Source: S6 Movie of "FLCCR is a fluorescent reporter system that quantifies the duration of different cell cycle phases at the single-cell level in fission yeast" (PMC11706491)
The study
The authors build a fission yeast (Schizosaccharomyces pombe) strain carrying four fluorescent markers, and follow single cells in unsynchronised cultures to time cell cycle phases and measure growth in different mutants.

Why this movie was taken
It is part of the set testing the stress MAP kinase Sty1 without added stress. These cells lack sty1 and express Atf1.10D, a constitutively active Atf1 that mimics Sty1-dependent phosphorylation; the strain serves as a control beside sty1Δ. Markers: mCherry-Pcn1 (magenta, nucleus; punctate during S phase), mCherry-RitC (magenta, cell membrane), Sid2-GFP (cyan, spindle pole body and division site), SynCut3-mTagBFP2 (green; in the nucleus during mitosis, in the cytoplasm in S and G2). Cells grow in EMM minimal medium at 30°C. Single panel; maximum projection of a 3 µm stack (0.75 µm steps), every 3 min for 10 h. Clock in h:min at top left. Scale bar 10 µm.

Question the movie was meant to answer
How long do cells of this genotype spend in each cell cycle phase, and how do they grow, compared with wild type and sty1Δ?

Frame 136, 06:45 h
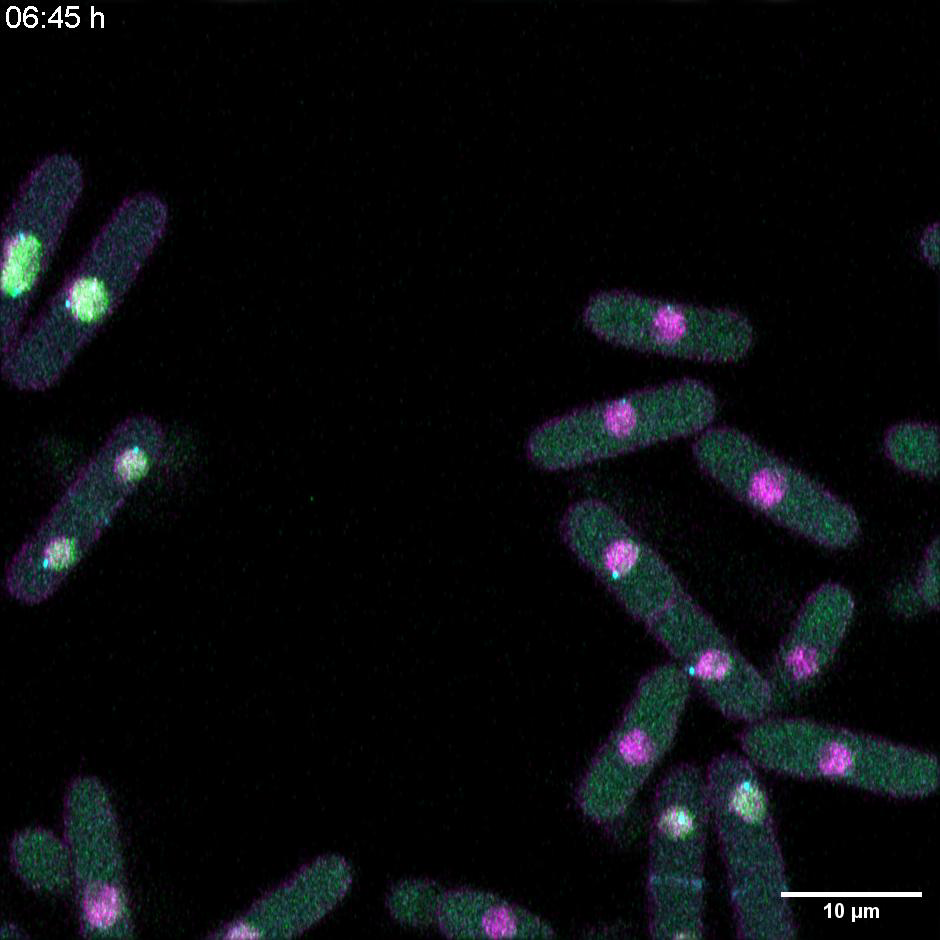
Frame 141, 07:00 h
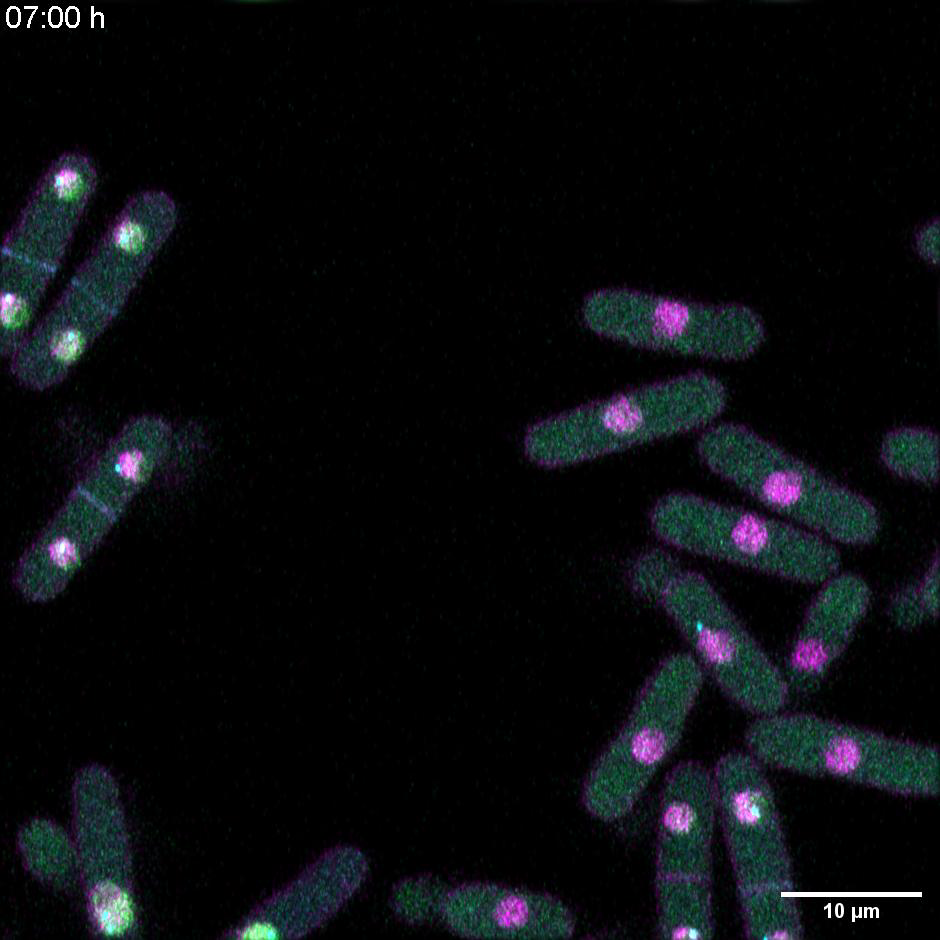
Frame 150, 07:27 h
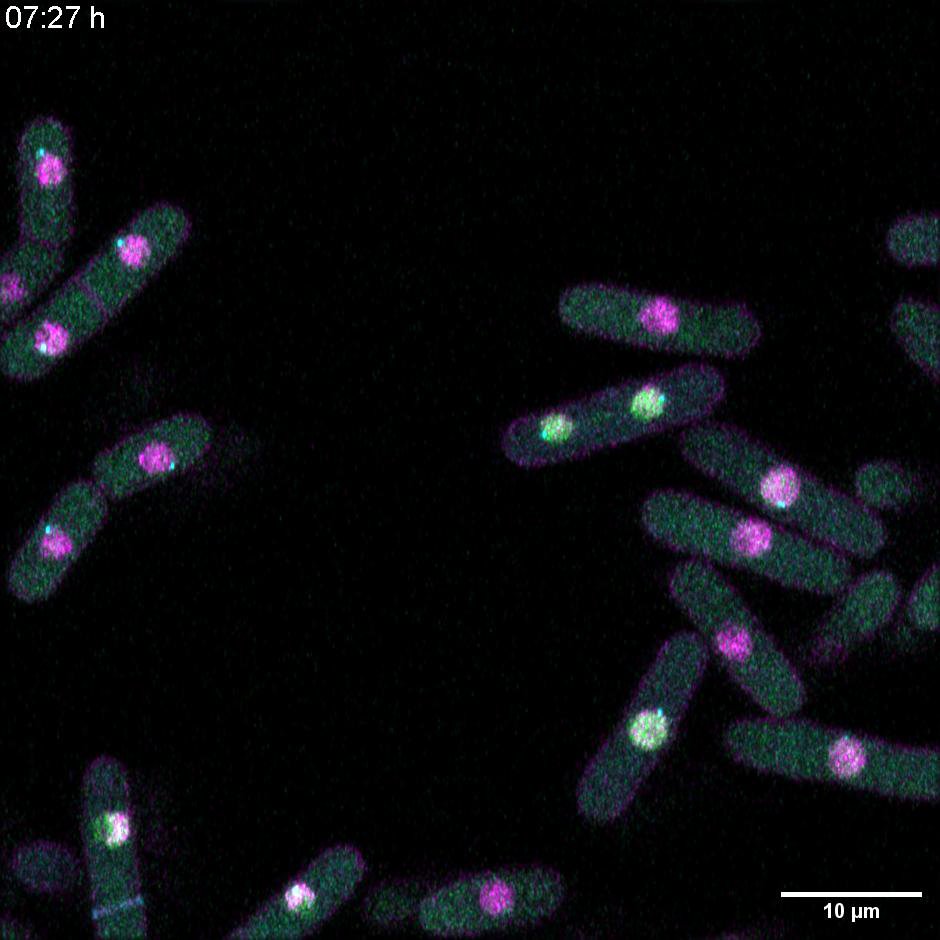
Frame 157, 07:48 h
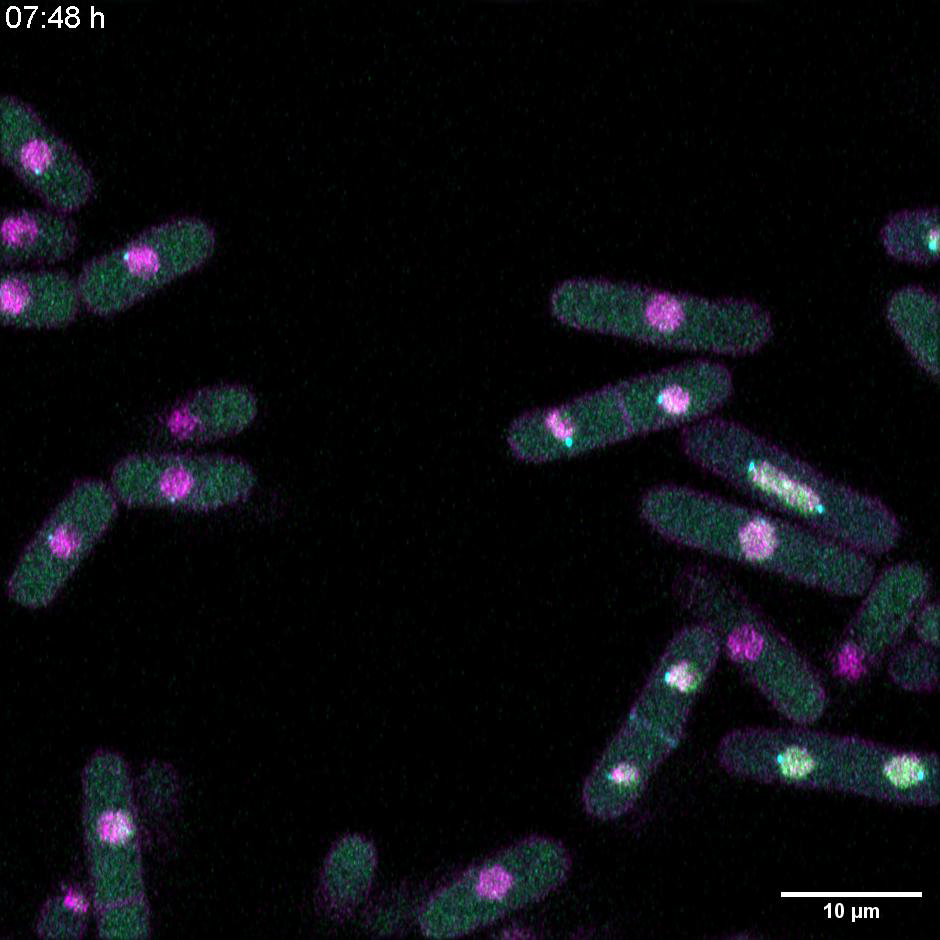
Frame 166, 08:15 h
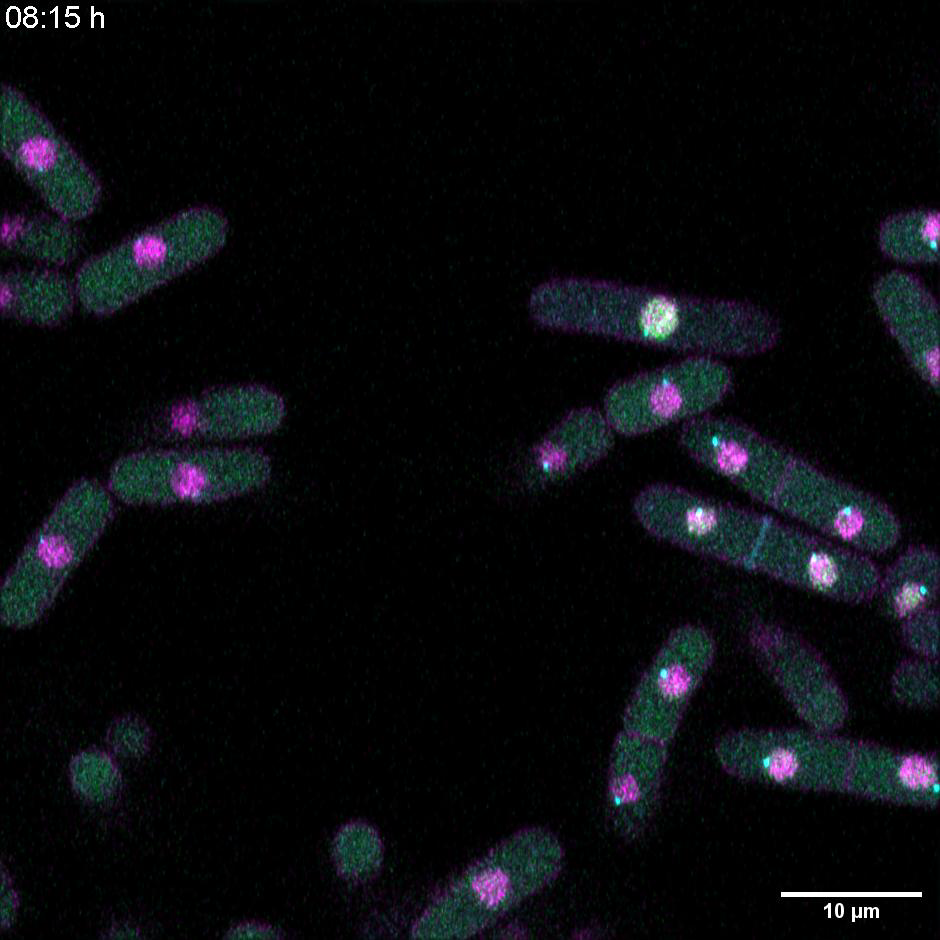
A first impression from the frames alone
Probable sisters begin SynCut3 import almost together but complete it about 20 minutes apart. Followed back through 06:18-06:36, both cells appear to come from the same mother, which septated at about 05:27. Both show the first nuclear SynCut3 at about 07:06-07:15. One empties its cytoplasm by 07:18 and is in anaphase at 07:27. The other, slightly longer at 16-17 µm, hovers at partial import and empties only by 07:39. Both then reach anaphase and septation on a similar schedule. Age, ancestry and local medium are shared and the longer cell is later, so neither size nor starting time explains the lag. Inference: the intermediate CDK state before the switch has a variable dwell time, perhaps set by unequal inheritance or noise in the Cdc25/Wee1 balance. Other sister pairs (04:45-04:54, 06:36-06:42) entered nearly together, so this is not a fixed property.

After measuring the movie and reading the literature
One sister cell's mitotic switch is unusually slow
In one pair of sister yeast cells, a mitosis marker began entering the nucleus within about 10 minutes of each other, but one cell finished the move in a few minutes while the other crept up over about 25 minutes and divided its nucleus 24 minutes later than its sister.

What cannot be tested comes first. This is one sister pair in a display-scaled movie, with no measure of Cdc25, Wee1 or cyclin, so the cause is unknown.

Fission yeast enter mitosis when CDK switches on, and SynCut3 then moves into the nucleus. The first reader claimed that two probable sisters began this together and finished about 20 min apart. The lineage is right, and so is the divergence. Sister A climbs a shallow foot and jumps from 107 to 195 grey levels in two frames. Sister B climbs from 75 to 157 over nine frames with no such jump, while its nuclear mCherry stays flat, so focus or tilt is an unlikely cause. The lag grows from 11 min at 25% import to 16 at 50%, 22 at 80% and 24 at nuclear division. Nearly half of it therefore exists early, and at a 15% threshold the two do not start together.

B has the slowest 40-80% rise of 141 scored entries in six movies: 14.0 min, others 3.9 ± 1.4, maximum 9.1. A relaxed detector, run to check for bias against slow entries, leaves B first (159 entries) once one edge-cut, mis-dated track is removed. Three results temper this. Divided by mCherry, B's lead in the rise shrinks to 9.5 against 8.05 min, and in time from half import it only ties a WT cell. A second cell of this movie rises gradually too, which suggests a tail rather than a separate state. And two set-aside sister pairs could, if their noisy traces were real, match A/B.

In 14 usable pairs linked automatically, lags up to 48 min are common, so 24 min is ordinary; but almost all of it is present by 20% import (added lag -4 to +8 min), against +13 min for A/B.

The reader's exclusion of size fails. At equal time A is the longer cell (14.1 vs 13.4 µm at f138); B is longer only at its later switch because it kept growing, which places the ramp in late G2. After full import B divides on the usual schedule, arguing against a spindle delay.

Fig 4 and S4, which show this experiment, average aligned traces; no sister or ramp analysis was found in the passages read. The nearest paper opened shows a gradual rise then a switch, graded without tyrosine-15 feedback; size and cyclin noise are also known inputs. B is best read as an extreme natural case, worth a sister-pair analysis of raw data.

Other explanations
1. Ordinary sister asynchrony with a long foot (25%). For: lags of 0-48 min are common in other pairs, and 15-80% rises have a median of 15 min and reach 39 min in this movie. Against: B lacks the steep phase and leads the 40-80% rise.
2. Optical effect of tilt, depth or the neighbour that settles against B at f141 (12%). For: B's cytoplasm is dimmer (42-47 vs about 60 in A), its peak green is lower (154 vs 193), and mCherry normalisation shrinks the difference. Against: mCherry is steady while green doubles; the ramp is in raw nuclear green.
3. Genotype (8%). For: both slowest entries (B and 55@198) are in this movie, and the 15-80% rise is slower here (median 15.0 min, n=24) and in sty1Δ (13.6, n=21) than in WT (8.4, n=32) and WT+DMSO (7.5, n=25); the paper finds longer M-G1 in both mutants. Against: one movie per strain with different display scaling; A and most cells of the strain have a steep phase.
4. Wrong lineage: excluded.
5. Spindle delay: disfavoured, the delay precedes full import and the later steps are normal.

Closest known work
Nearest, opened at passages: PMC12310531 (Nature 2025). Same: SynCut3 as a cytoplasmic CDK sensor; gradual rise then rapid switch in single cells; graded rise when Y15 feedback is lost. Differs: graded rise made by mutation; no sister comparison in the passages read. Left as new: one sister pair in which a cell with intact CDK genes shows a slow graded rise.
PMC8248981 (eLife 2021, opened at passages): single-cell Cut3 traces by size; bistability depends on tyrosine phosphorylation; transition sharper in larger cells. Differs: no sister lag in passages read.
PMC6488275 (Curr Biol 2019, opened at passages): noisy Cdc13 and a Wee1/Cdc25-dependent threshold make entry probabilistic. Differs: when cells divide, not how steeply they switch.
Not opened: PMC9457408, PMC9822260, PMC5478097.

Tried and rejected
First event detector with tight linking missed A and B; loosened in a check. Profile-based lengths ran into neighbours; segmented lengths used. Relaxed detector to test bias against slow entries (its last summary line failed, so only the ranked tables are used); its one slower track, main 12@71, rejected on viewing; a sty1-as track (28@113) is slow only after mCherry division (11.1 min, still below B at 13.2). Of 17 automatic sister pairs three are set aside: other1 0@42 (174 min, mis-link), other1 8@84 (poor trace, large jump; its added lag of +30 min would exceed A/B if real), main 5@70 (noisy foot; added lag +4.7 min by 20%, +16.7 min by 25%, the latter above A/B). The other 14 were not checked by eye. WT 0@99 viewed: bright within a few frames, then a long full-import period.

